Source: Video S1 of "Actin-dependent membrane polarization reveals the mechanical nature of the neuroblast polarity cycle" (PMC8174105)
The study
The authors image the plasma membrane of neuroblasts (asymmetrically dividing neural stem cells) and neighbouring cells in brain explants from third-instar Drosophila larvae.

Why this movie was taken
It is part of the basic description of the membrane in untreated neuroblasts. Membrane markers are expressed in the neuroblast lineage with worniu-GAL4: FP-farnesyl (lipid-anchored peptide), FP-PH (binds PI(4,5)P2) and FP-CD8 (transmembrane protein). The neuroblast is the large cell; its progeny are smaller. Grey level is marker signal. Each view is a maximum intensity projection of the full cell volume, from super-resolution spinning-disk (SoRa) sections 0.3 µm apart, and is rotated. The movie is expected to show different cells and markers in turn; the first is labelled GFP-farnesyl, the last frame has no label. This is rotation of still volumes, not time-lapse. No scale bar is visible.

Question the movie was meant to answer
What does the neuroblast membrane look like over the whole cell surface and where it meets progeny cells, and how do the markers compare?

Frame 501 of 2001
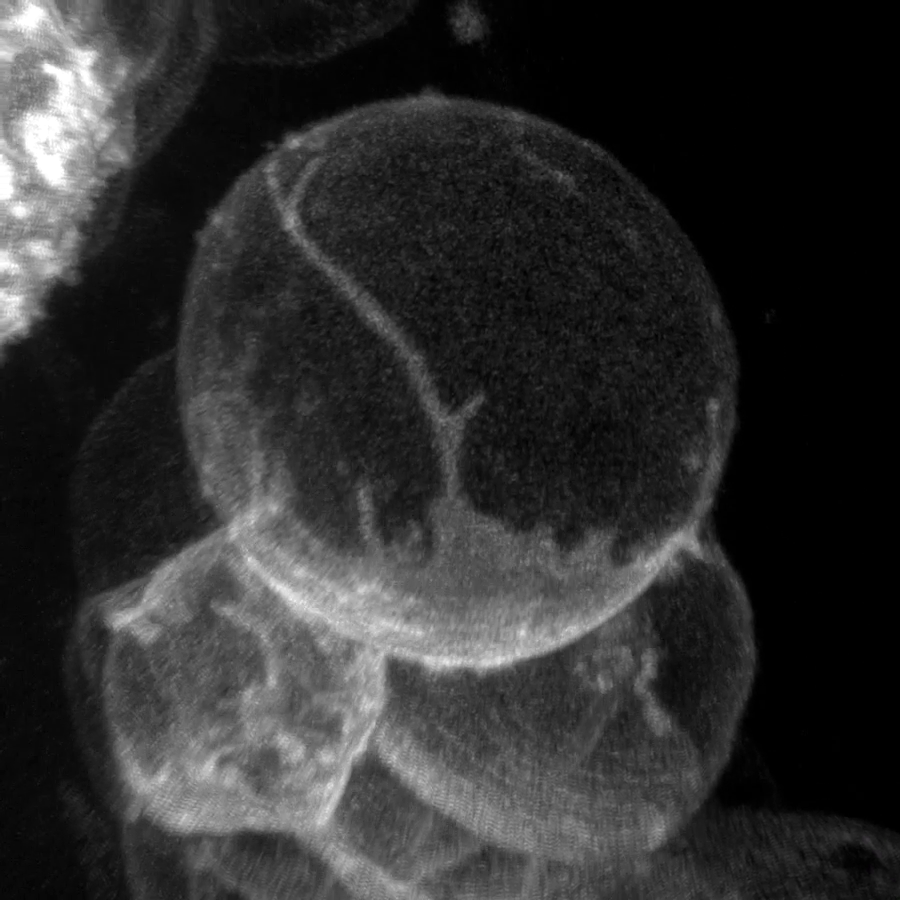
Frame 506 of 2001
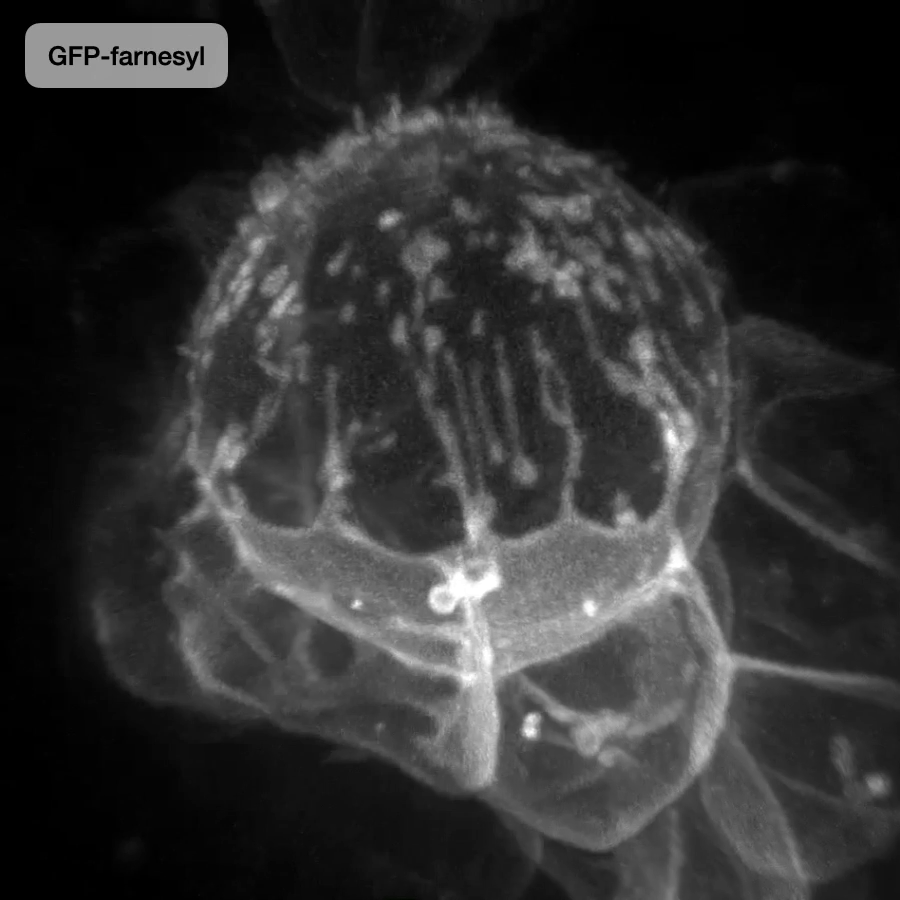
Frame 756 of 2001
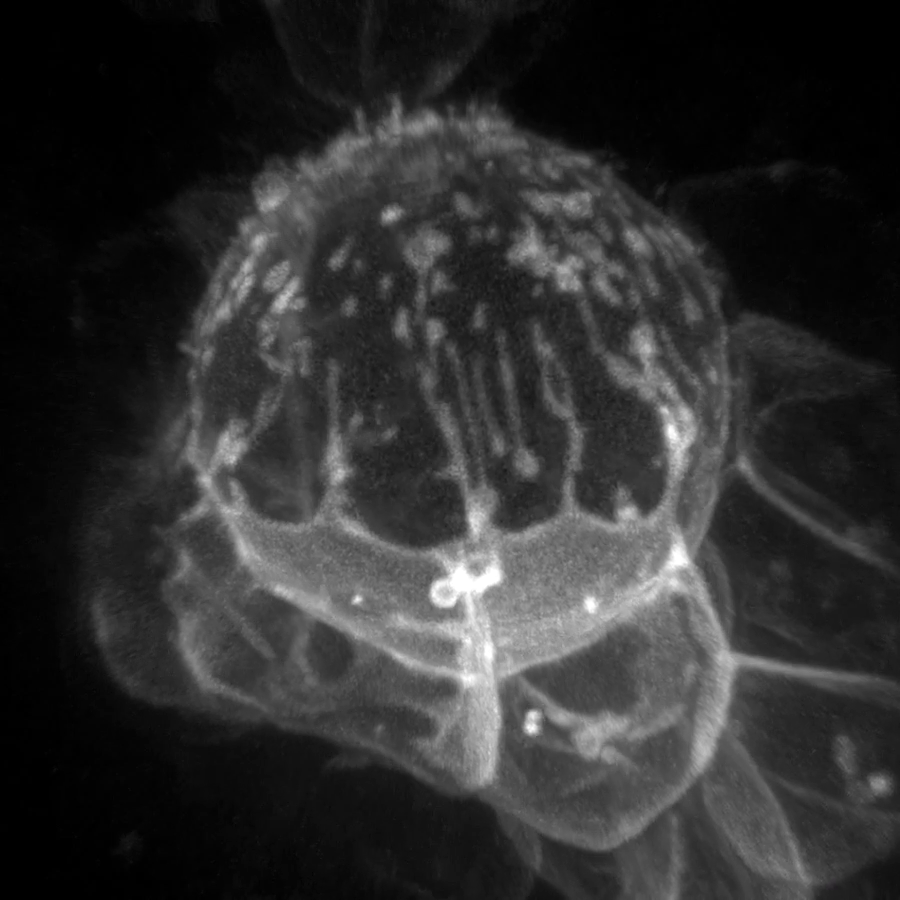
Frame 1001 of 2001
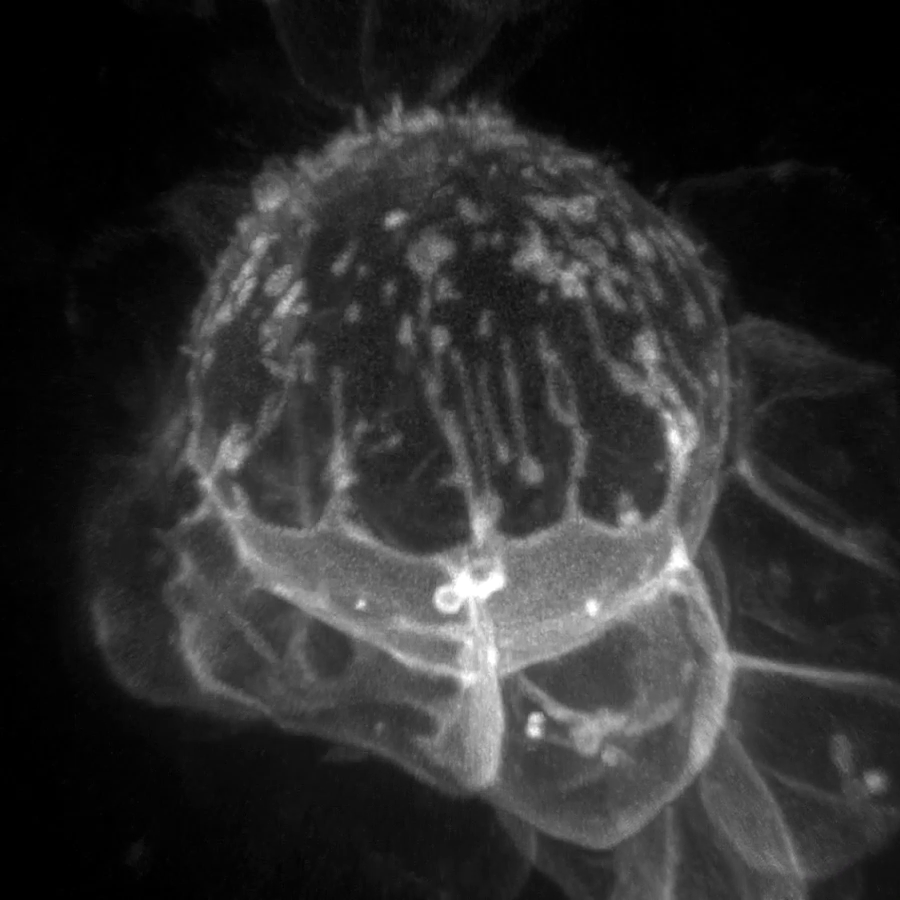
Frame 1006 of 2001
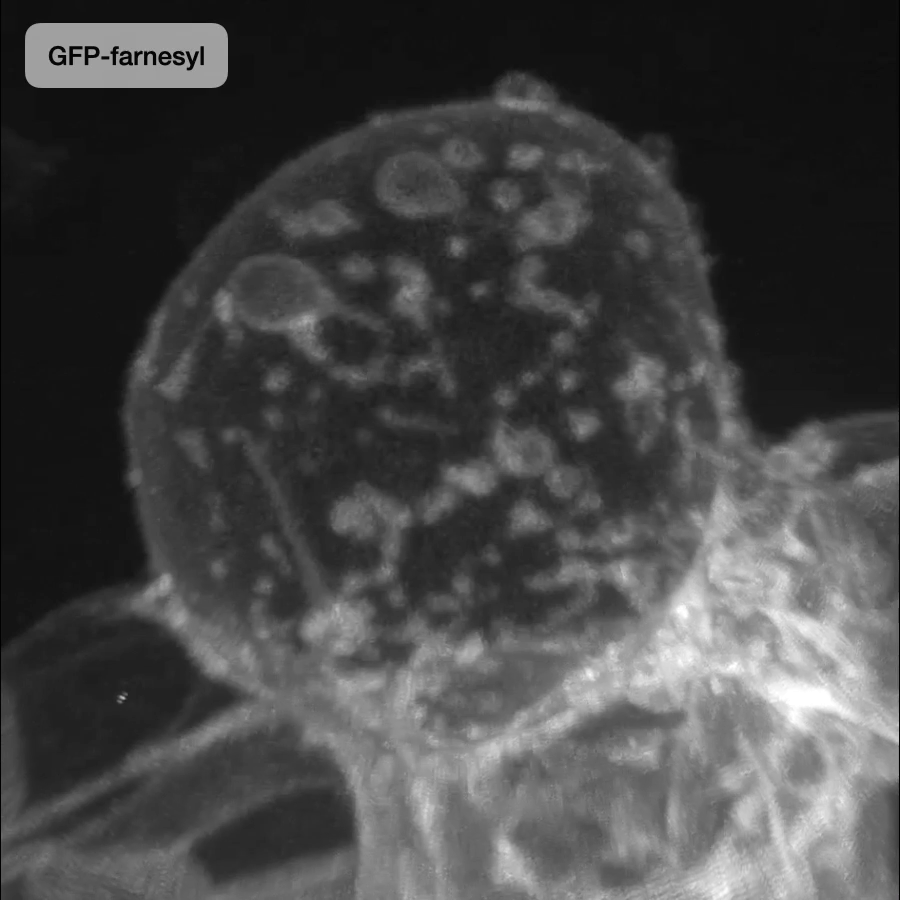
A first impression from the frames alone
Concave contact rim with ridges at its cusps looks like a pinned edge that has drawn back and left strands. Seen: the free edge of the contact is a row of smooth concave arcs, and ridges rise from several of the points between arcs. The first cell has U-shaped bays between its ridges, and the fourth has a rim with pointed corners. Established: adherent edges under tension form concave arcs between fixed points, and a withdrawing edge can leave retraction fibres at those points. Inference: the daughter contact may once have reached further up the neuroblast and withdrawn except at pinned adhesions. The ridges would then be retraction strands, not a membrane store built by the neuroblast. Equally, the neuroblast may fold where its membrane is pulled at those points. Still volumes cannot show direction.

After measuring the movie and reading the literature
Scalloped contact edge forms as it is pulled up
The scalloped edge where a fly neural stem cell meets its daughters is real in one still cell, and in the one time-lapse cell that could be measured the scallops and a strand appeared while the edge moved overall towards the far pole, although part of it slipped back a little as the strand grew.

The question is whether the scalloped border between a neuroblast and its daughters records a contact that once reached further up and withdrew, leaving strands at pinned points. Force, adhesion and the ownership of the strands cannot be tested in these movies, which label mother and daughters with the same marker.

The shape is real but less general than claimed: 1 of the 3 named cells fits fully. In cell 2 the rim is a chain of arcs with ridges on three cusps; the arcs fit smooth parabolas, though only one is strongly concave. Some ridges there end free above the rim. Cell 1 has two bays and ragged teeth, and cell 4's edge is mainly domed outward. Similar rims are visible in 4 of 8 other movies, including PH and CD8 cells in S1.

Stills cannot give direction; one time-lapse cell could be measured. In Video S3 the rim is smooth about 15 minutes before anaphase. As membrane domains start moving apically, scallops appear and a tooth grows into a strand. The first arc formed as one end of the rim rose about 1 µm while the middle stayed put. From frame 44 to 96 the cusp rose 1.6-1.8 µm and its flanks 1.4-1.5 and 0.3-0.4 µm. In this 1 of 1 cell, scallops therefore began without prior withdrawal of the arc.

Not everything agrees. The whole rim had shifted 0.35-0.6 µm basally just before. The right flank later slipped back 0.56-0.63 µm while the cusp rose, so the strand grew partly beside a locally withdrawing edge. The cusp barely outran the left flank. In S8, withdrawal left branched patches on the neuroblast. By eye, anaphase withdrawal in S3 and the S4 DMSO cell left no strands on the rim, and in S8 a toothed edge climbed over the neuroblast.

The best account, at about 60%, is uneven apical pull in early mitosis with some local slipping between held points. Simple retraction remnants are less likely, about 20%, and not excluded.

The source paper already states that contacts move apically and relax in anaphase, describes the extensions and outlines the horned contact in Fig 2B. Later work reports apical actomyosin flow at this stage. Only the arc geometry and local slip are left, from one cell. Two colours, an adhesion marker and laser cutting would decide. The movie's cells match Fig 1D, so it appears to be the Video S2 set.

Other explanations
1. Strands left by an edge that had withdrawn (first reader): about 20% as main cause. For: the 0.56-0.63 µm slip beside a growing strand in S3 and the earlier basal shift; branched patches remain on the neuroblast as the S8 contact withdraws, frames 102-112; contacts relax in anaphase. Against: S3 scallops appeared before that slip and the rim ended higher than at frame 44; anaphase withdrawal in S3 and S4 DMSO left no strands standing on the rim by eye, 0 of 2.
2. Filopodia grown actively by progeny: about 10%. For: the authors call them filopodial extensions from progeny, and membrane features associate with Lifeact. Against: they appear with the apical movement of domains, though growth and pull cannot be told apart here.
3. Neuroblast folds, independent of the progeny edge: about 9%. For: some ridges in cell 2 stand free of the rim. Against: others are continuous with the rim; ownership unresolved.
4. Projection artefact: about 1%. Arcs survive rotation and occur with three markers.

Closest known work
PMC8174105 (opened; source) is nearest: same rim, extensions, apical pull and anaphase relaxation, and Fig 2B outlines the horned contact. Left as new: only the arc-and-cusp geometry and the local slip beside a growing strand, in one measured cell. PMC10331462 (opened, passages): apical SCAR/Arp2/3 protrusions on mitotic neuroblasts, argued not to be a needed membrane reservoir; nothing on contact-rim arcs in the passages read. It cites LaFoya and Prehoda 2023, Dev Cell, on a membrane reservoir; not found in the open library, not read, so it may already cover this. PMC8641948 (opened, passages): apically directed actomyosin flow in early mitosis, a plausible force; no rim geometry. PMC6524966 (abstract): actin-dependent cortical flow. PMC4910015 and PMC9106588 (abstracts): edge retraction and retraction fibres in mitotic rounding of matrix-adherent cells, the analogy behind the first reading.

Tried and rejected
Frame 801 tracing at threshold 56 is contaminated by ridge bases, so 62-68 is used. S3 tracing was run at thresholds 100, 115 and 135 with the same net direction; after about frame 112 some columns fail, so later values are not used. The cusp and left-flank windows overlap (x 95-118 and 84-100), so their difference is a weak measure. S4 DMSO and S8 rims were judged by eye only. S4C (LatA after 20 min) has a ragged rim, but contact and neuroblast domains cannot be separated; S5, S7 and S10 have too much punctate PH background.

